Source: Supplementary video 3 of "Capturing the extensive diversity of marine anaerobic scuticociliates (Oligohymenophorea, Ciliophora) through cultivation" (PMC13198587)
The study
The authors cultured scuticociliates, small ciliated protists, from low-oxygen and oxygen-free marine sediments, and examined them by live observation, silver impregnation, electron microscopy and 18S rRNA gene sequencing.

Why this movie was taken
It accompanies the description of undescribed Maricyclidium lineages 1-4. The opening label reads "Maricyclidium lineage 4 strain CRVAR2B", a strain from rocky beach sediment at Červar, Croatia (Adriatic Sea). The last frame has no label; whether the whole movie shows this strain or other lineages follow is unsure, so any later labels should be noted. Cultures are non-clonal and also contain unidentified prokaryotes and, in some cases, other protists. Living, untreated cells are filmed by transmitted light (the methods give differential interference contrast, Canon 80D camera). There is no fluorescent marker; colours report nothing specific. Single panel. Frame interval, playback speed, magnification and scale are not stated.

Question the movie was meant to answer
What do living cells look like, including their shape and cilia, and how do they behave and move?

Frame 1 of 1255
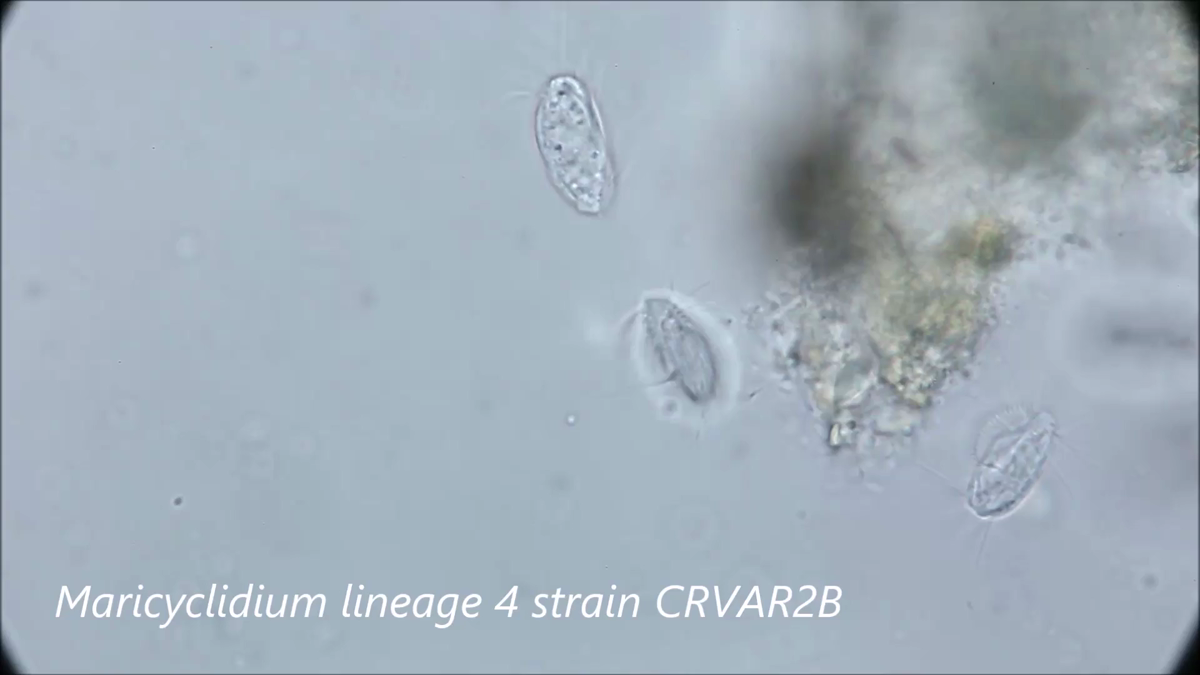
These are living *Maricyclidium* cells, small scuticociliates in a non-clonal culture with prokaryotes, beside a clump of sediment or detritus. In related cyclidiid ciliates, somatic cilia drive swimming, and many cells alternate darts with motionless pauses. During a pause, the oral membranelles drive a feeding current while the paroral membrane, a row of cilia along the mouth, spreads like a sail and sieves bacteria from the water. In the anaerobic relative *Cyclidium porcatum*, mitochondria have become hydrogen-making hydrogenosomes that may still make some ATP with a retained complex V (PMC6993867), and another anaerobic scuticociliate houses bacteria and methanogens (PMC8852324), but nothing here shows that metabolism directly.

Three elongate cells lie near focus. The one beneath the clump holds a curved, finely striped fringe off one flank, most likely its spread paroral membrane, while stiff single cilia radiate from its body. That posture suggests it is paused and filtering, probably on bacteria around the detritus. The uppermost cell is packed with refractile granules, which could be food vacuoles, reserves or symbionts, and a thin filament trailing from its rounded end is probably the caudal cilium. The middle cell also bears outstretched cilia.

One frame cannot establish movement, so the coming frames must show whether these cells stay put, beat their oral cilia, or dart away.

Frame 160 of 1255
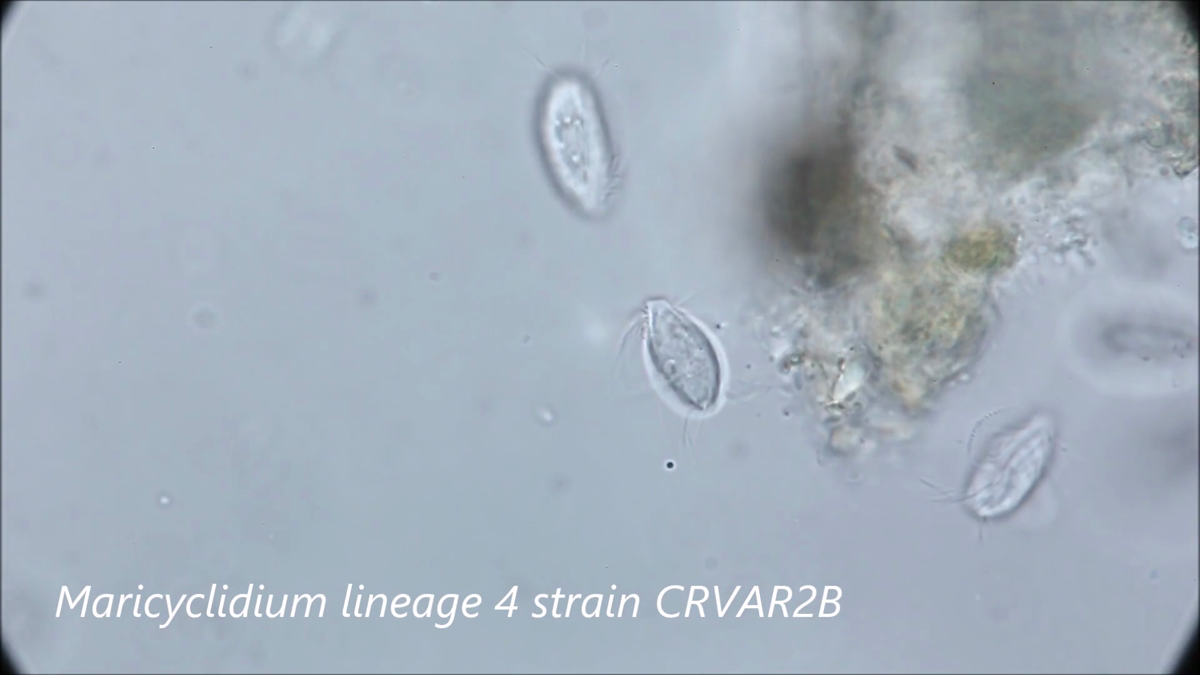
All three cells are in a sustained pause, yet at least one works its mouth throughout: none changes position or heading across these 160 frames, while the cell beneath the detritus beats its paroral membrane. From about frame 82 the membrane stands out as an arc of evenly spaced dots, probably cilia cut optically across. It collapses toward a short dark line at the rear of the mouth and spreads again within a few frames, over and over, while the body outline stays about equally sharp. This repeated stroke fits active filter feeding. Its true rate cannot be read here.

The middle cell shows an arched fringe curving out from its flank early on, probably its paroral membrane, with short striped rows beside it that are likely membranelles. Later, cilia fan from its narrow, blunt anterior end, while fine filaments trail from the opposite pole. The uppermost cell has a row of cilia along its flank near its narrower end, which supports the reading that its rounded end is posterior.

Loose particles drift slowly around the cells without converging on any mouth, so no feeding current or capture is visible. The uppermost cell's granules fade because the focal plane moves, not because the contents are digested.

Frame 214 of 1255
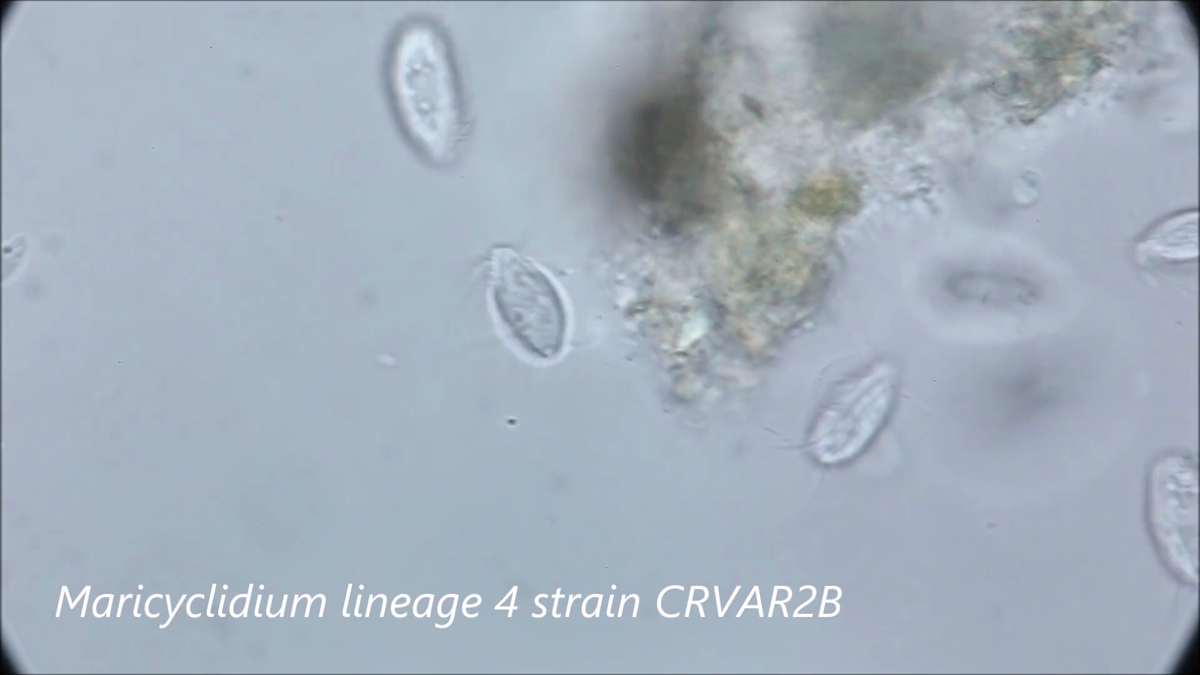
The *Maricyclidium* cells remain paused and probably filter feeding: all three hold their spacing and headings relative to the detritus while the whole field is moved, so this shared shift is not swimming. Extended cilia persist around the middle cell. The cell beneath the clump goes on beating its paroral membrane, which alternates between a wide dotted arc and a dark line drawn in toward the mouth, several times over, with the body outline unchanged. The membrane itself is therefore moving; defocus does not explain the changes. Moving the field reveals two more elongate cells, at least one with similar granular contents, suggesting that several cells have gathered around this detritus, possibly where bacteria are abundant.

A much smaller body travels steadily past the paused cells while nearby particles keep their places, so it is probably swimming rather than drifting. It may be another protist, but its identity and any flagella or cilia are unresolved. These stationary particles also give no support here for a strong feeding current, although they could be stuck to the glass.

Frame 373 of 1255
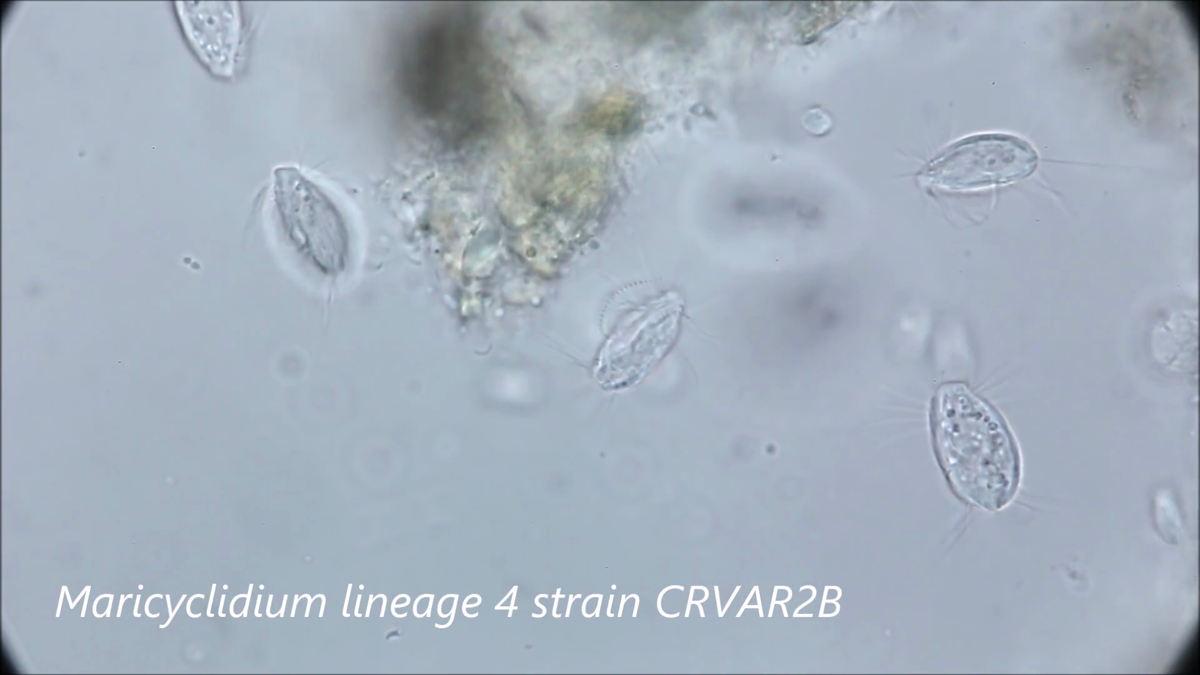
The *Maricyclidium* cells stay in place with their somatic cilia stiff while their mouths keep beating: once the field stops moving, at least five hold position and heading, even as small blurred bodies, probably swimming protists, come and go around them. The cell beneath the detritus shows its paroral membrane best. An arc of regularly spaced dots, probably individual cilia cut optically across, stands off its flank in an evenly spaced row that could work as a sieve. It repeatedly shortens to a dark line near the rear of the mouth and returns within a few frames, including stretches when the body's focus is constant.

The cell farther beyond the clump, now fully in view, beats its membrane too: the looped veil on its flank switches between a broad, round sail and a narrower, angular fold. One very long filament, probably the caudal cilium, extends from its rounded posterior end. The granular cell below it fans stiff cilia from its narrow anterior end and along its sides. Somatic cilia held this way are not driving swimming, so motility is restricted to the oral cilia. Neither particle flow toward a mouth nor prey capture is resolved.

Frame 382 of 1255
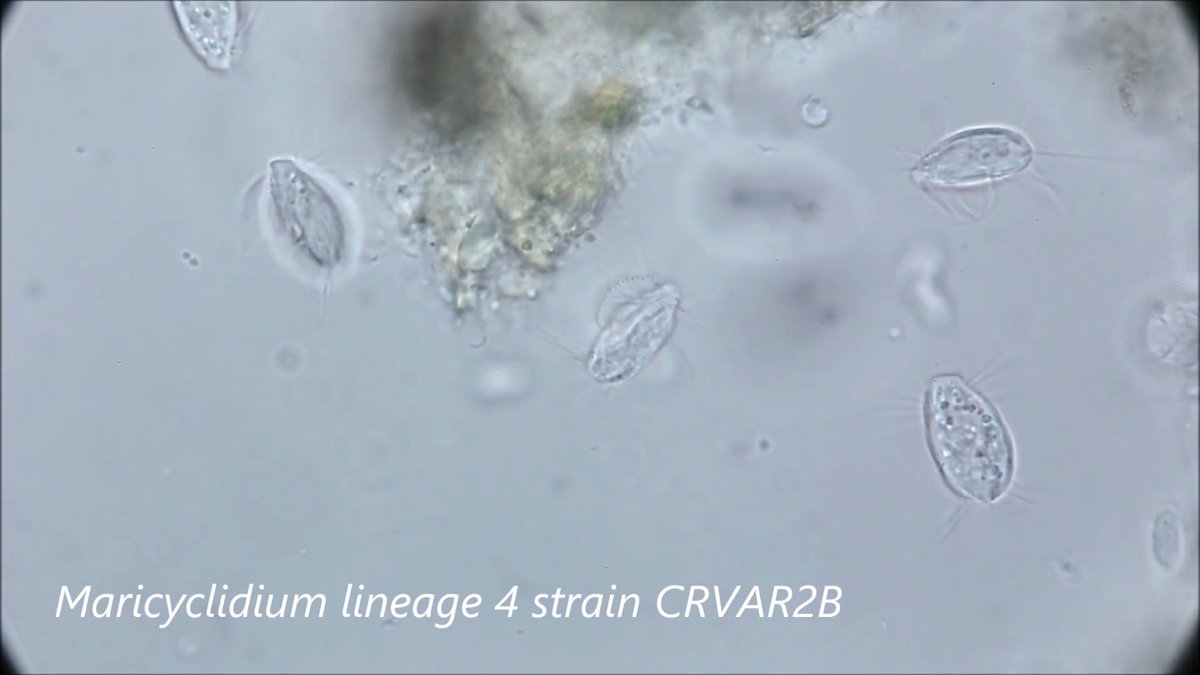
The cell beneath the detritus makes another stroke of its paroral beat while the rest of it stays paused. Its dotted ciliary arc stands fully spread, almost vanishes by frame 376, leaving a short dark line close to the rear of the mouth region, and is back at nearly the same curvature by frame 379. The body outline and nearby detritus stay equally sharp throughout, so focus does not explain it. This repeats the collapse and spreading of the preceding frames and is not an isolated flick.

Such a stroke could drive water through the membrane, clear the sieve or push trapped bacteria toward the mouth, but no particle is seen to be transferred. Tilting of the membrane partly out of the optical plane may contribute to its disappearance.

The other *Maricyclidium* cells hold their headings, with somatic cilia outstretched, and shift only with the whole field. Two small blurred bodies leave the granular cell's anterior end and move toward the cell above it, overlapping as they go. They are probably swimming protists.

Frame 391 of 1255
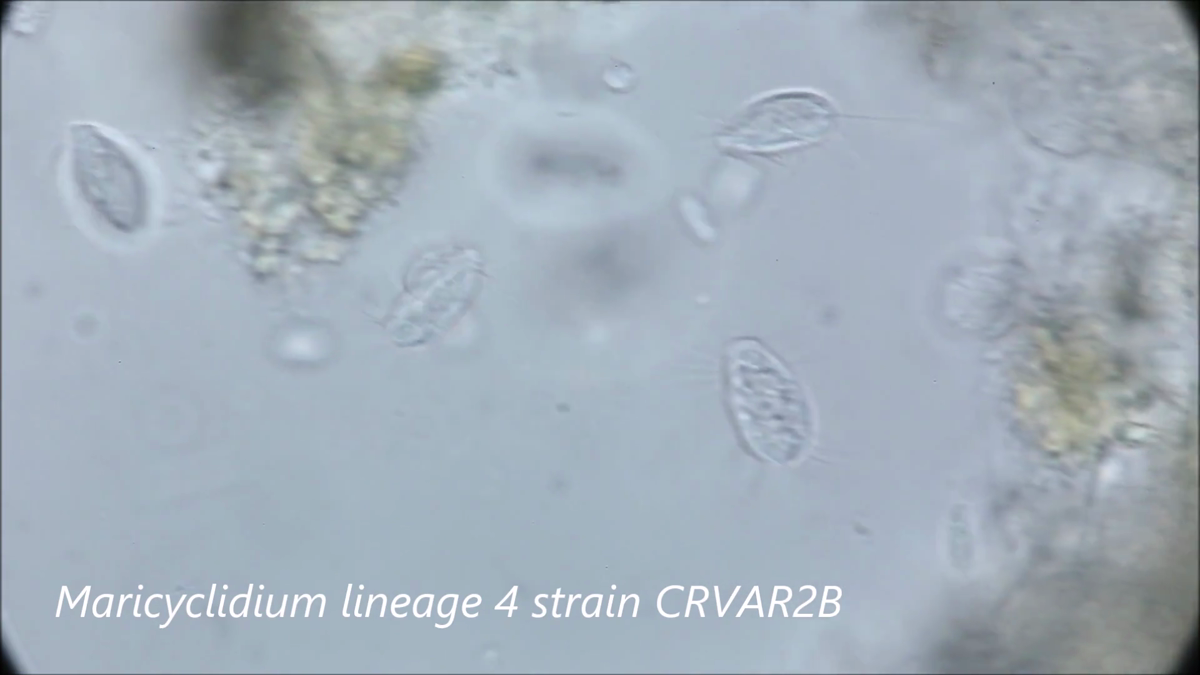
The *Maricyclidium* cells stay paused, probably filter feeding: the four fully visible cells keep their spacing while the whole field is moved. The cell beneath the detritus still holds a looped paroral membrane near its narrow anterior end once the blur of that move clears, so neither its beating nor the disturbance leads into swimming. Cilia still project from the granular cell, and the cell above it keeps its long caudal filament extended. That cell's body may tilt slightly, but without any clear advance.

By contrast, a small elongate body near a second detritus clump shifts roughly half its length along its axis relative to the granular cell and a nearby particle. It is probably a slowly swimming protist, although local drift is possible. The two overlapping bodies near the upper cell now separate: one is slim, and the other, rounder and blurred, lies beside that cell's mouth. A rounded, blurred body beside the new detritus holds its place, and its identity is unresolved.

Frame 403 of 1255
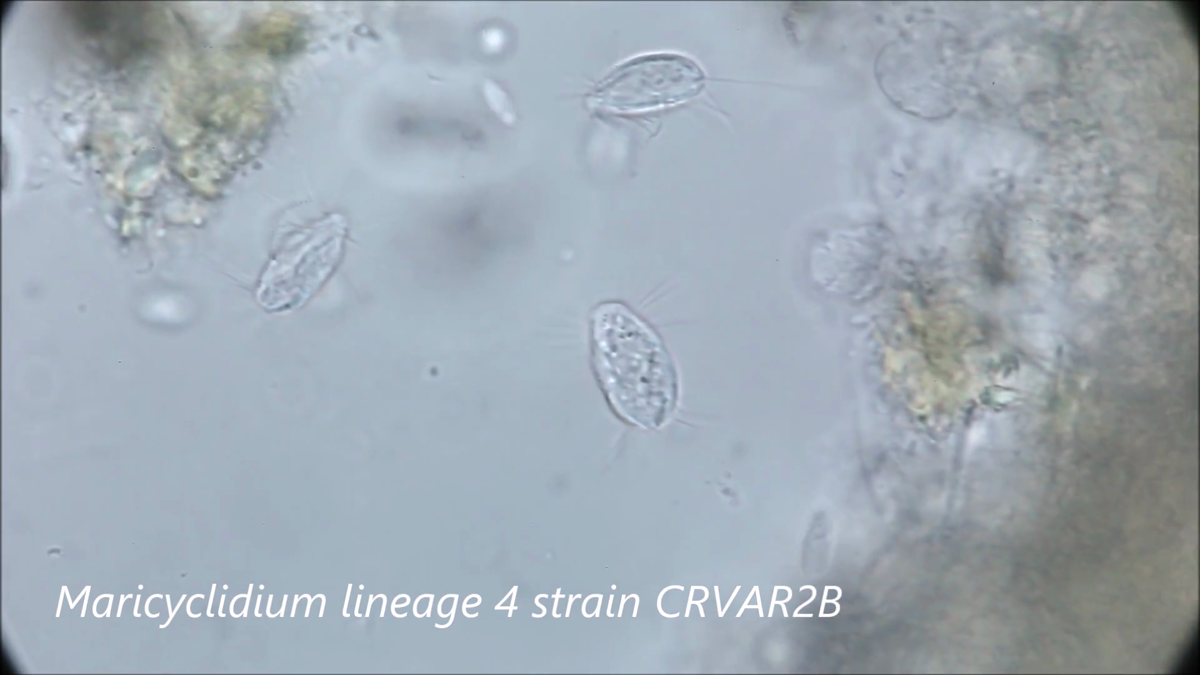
The *Maricyclidium* cells go on with their pause, probably filter feeding, while smaller protists swim between them. As the field moves, the three cells that stay fully in view keep their spacing and headings. The cell beneath the detritus keeps its looped paroral membrane spread, and a fine filament, likely the caudal cilium, trails from its opposite end. The granular cell's stiff cilia fan more sharply from its narrow anterior end, which reflects better focus rather than renewed beating.

The slim body that separated near the upper cell advances steadily along its long axis by about two of its own lengths. Nearby particles stay in place, so it is probably a swimming protist, not drifting. The elongate body by the second clump also continues steadily, which weakens the drift explanation I allowed earlier. The rounder, blurred body stays beside the upper cell's mouth. It travelled there from the front of the granular cell, so it is more likely a second protist that has slowed or settled than the upper cell's own paroral membrane, which was sharp on that flank before it arrived.

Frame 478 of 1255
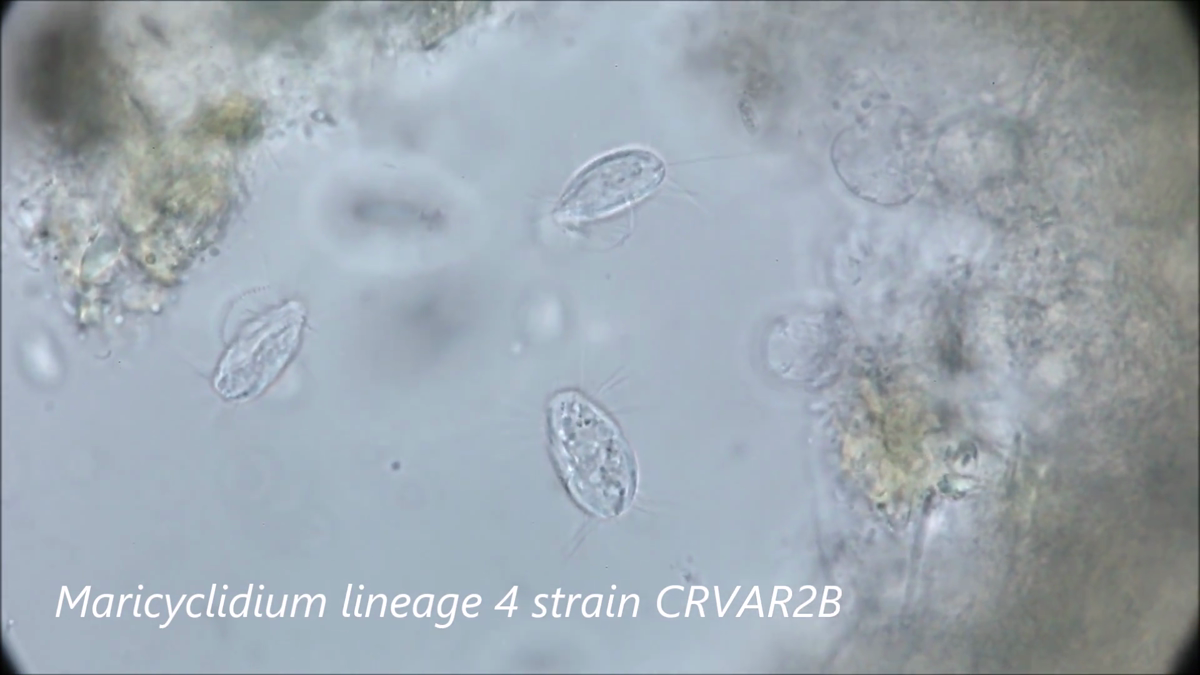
The *Maricyclidium* cells keep feeding in place: the three fully visible cells hold nearly constant spacing, with stiff cilia extended, while the field is moved. The cell beneath the detritus beats its paroral membrane repeatedly. Its dotted arc is wide at frames 445, 454 and 463 and drawn in to a short dark line at 448 and 457, with the body equally sharp each time. The upper cell's loop also changes shape from view to view, and its whole body slowly turns by roughly five to ten degrees without advancing.

The blurred body beside the upper cell's mouth persists as a separate object. It shows beside the sharp membrane loop and creeps toward the cell's anterior tip, so it is probably a small protist at another depth.

A second small blurred body passes the upper cell's narrow end and moves on toward the granular cell, probably swimming. Another, between the detritus and the cell beneath it, turns and moves away over one to two of its own lengths, by slow swimming or drift. Neither visibly provokes a dart, and no capture is seen.

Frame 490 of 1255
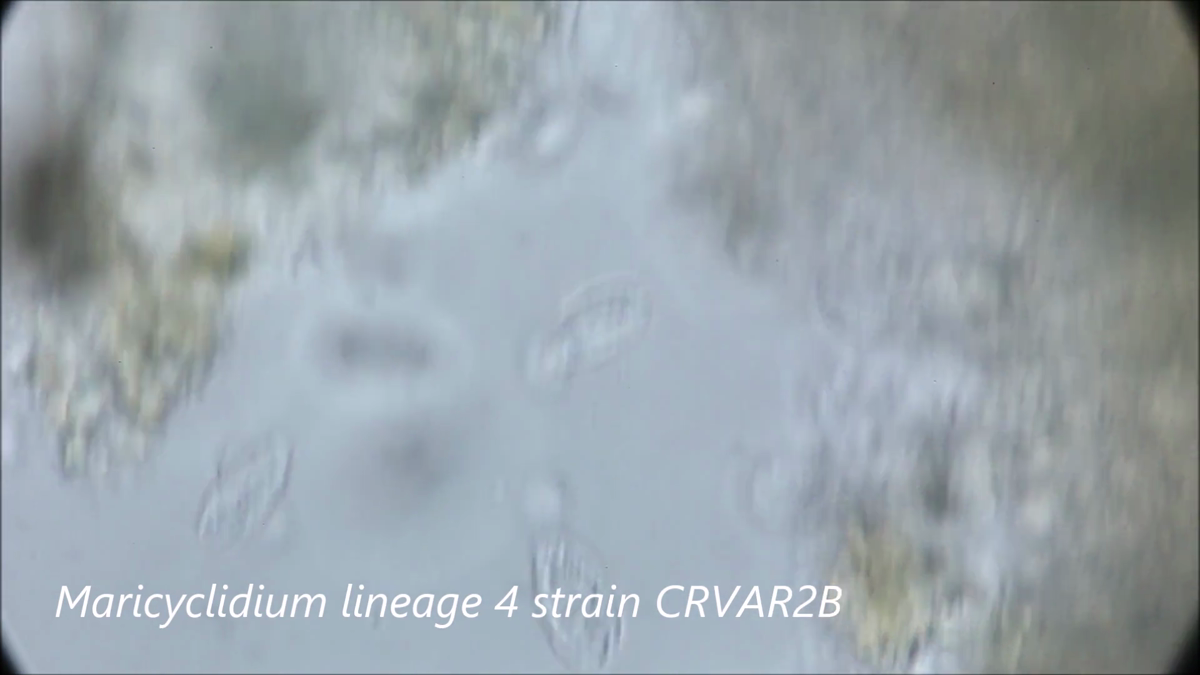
The *Maricyclidium* cells stay paused, probably still filter feeding, because all three keep their spacing while the whole field shifts. The cell beneath the detritus still holds its paroral membrane out: its dotted arc weakens, shows a dark inner end at frame 484, and is wide again by 487. A stroke of the continuing beat would look like this, but motion blur arrives at the same time and the two cannot be separated. The upper cell keeps its flank loop and long caudal filament extended up to that point. Motion blur then hides the cilia in the final frame, so a change in their beat there could not be detected.

The small blurred body between the upper and granular cells keeps closing on the granular cell's narrow anterior end, covering about one of its own lengths relative to the cells. This continues its earlier course and makes a swimming protist more likely than drift. The granular cell does not dart away, and no contact or capture is visible.

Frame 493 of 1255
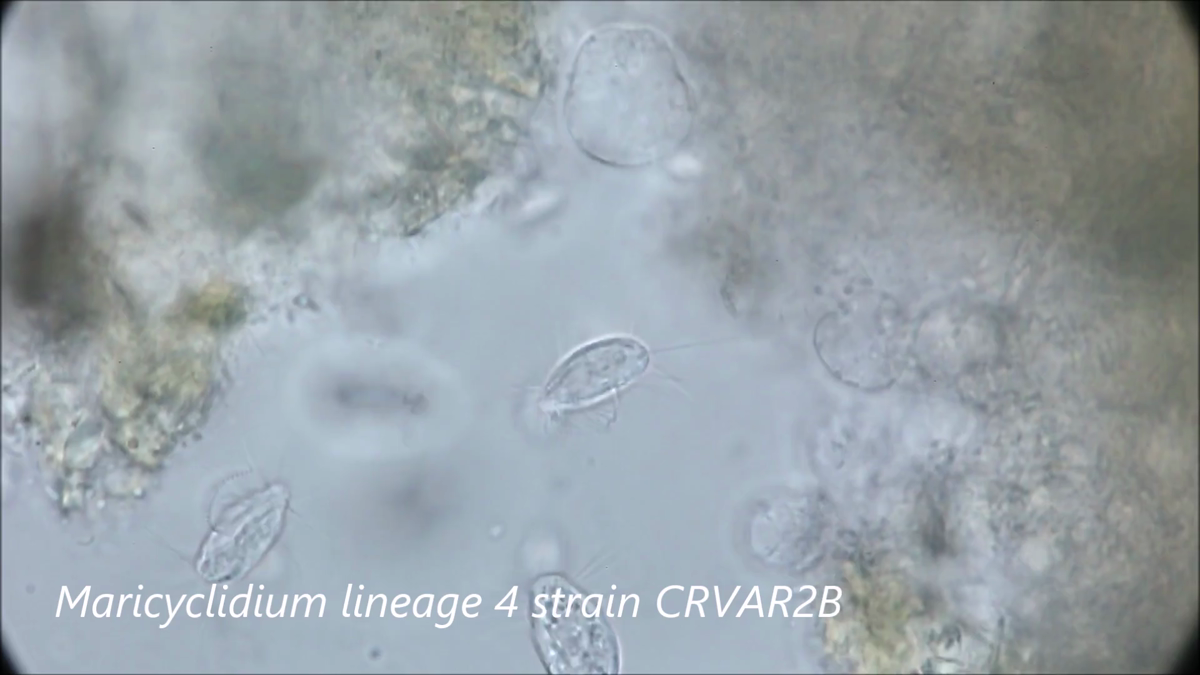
The *Maricyclidium* cells remain paused, probably still filter feeding: over these three frames they shift with the detritus as the field is moved, keeping their spacing and headings. As the motion blur clears, the cell beneath the detritus still holds its paroral membrane out as a dotted arc, so being moved triggered neither a lasting fold nor an escape dart. The upper cell keeps its long caudal filament straight behind its rounded end, with stiff cilia at its narrow anterior end. The hooked strand hanging from its flank is probably the edge of its own paroral membrane, since it lies where the looped veil stood before.

The small body in front of the granular cell now lies almost at its anterior tip, but overlap at different depths could look the same, and no engulfment is visible.

Several rounded, thin-edged bodies now stand out along the detritus, one larger than the ciliates. They could be other protists, cysts or empty coverings. They were hidden by blur, so they have not newly arrived.

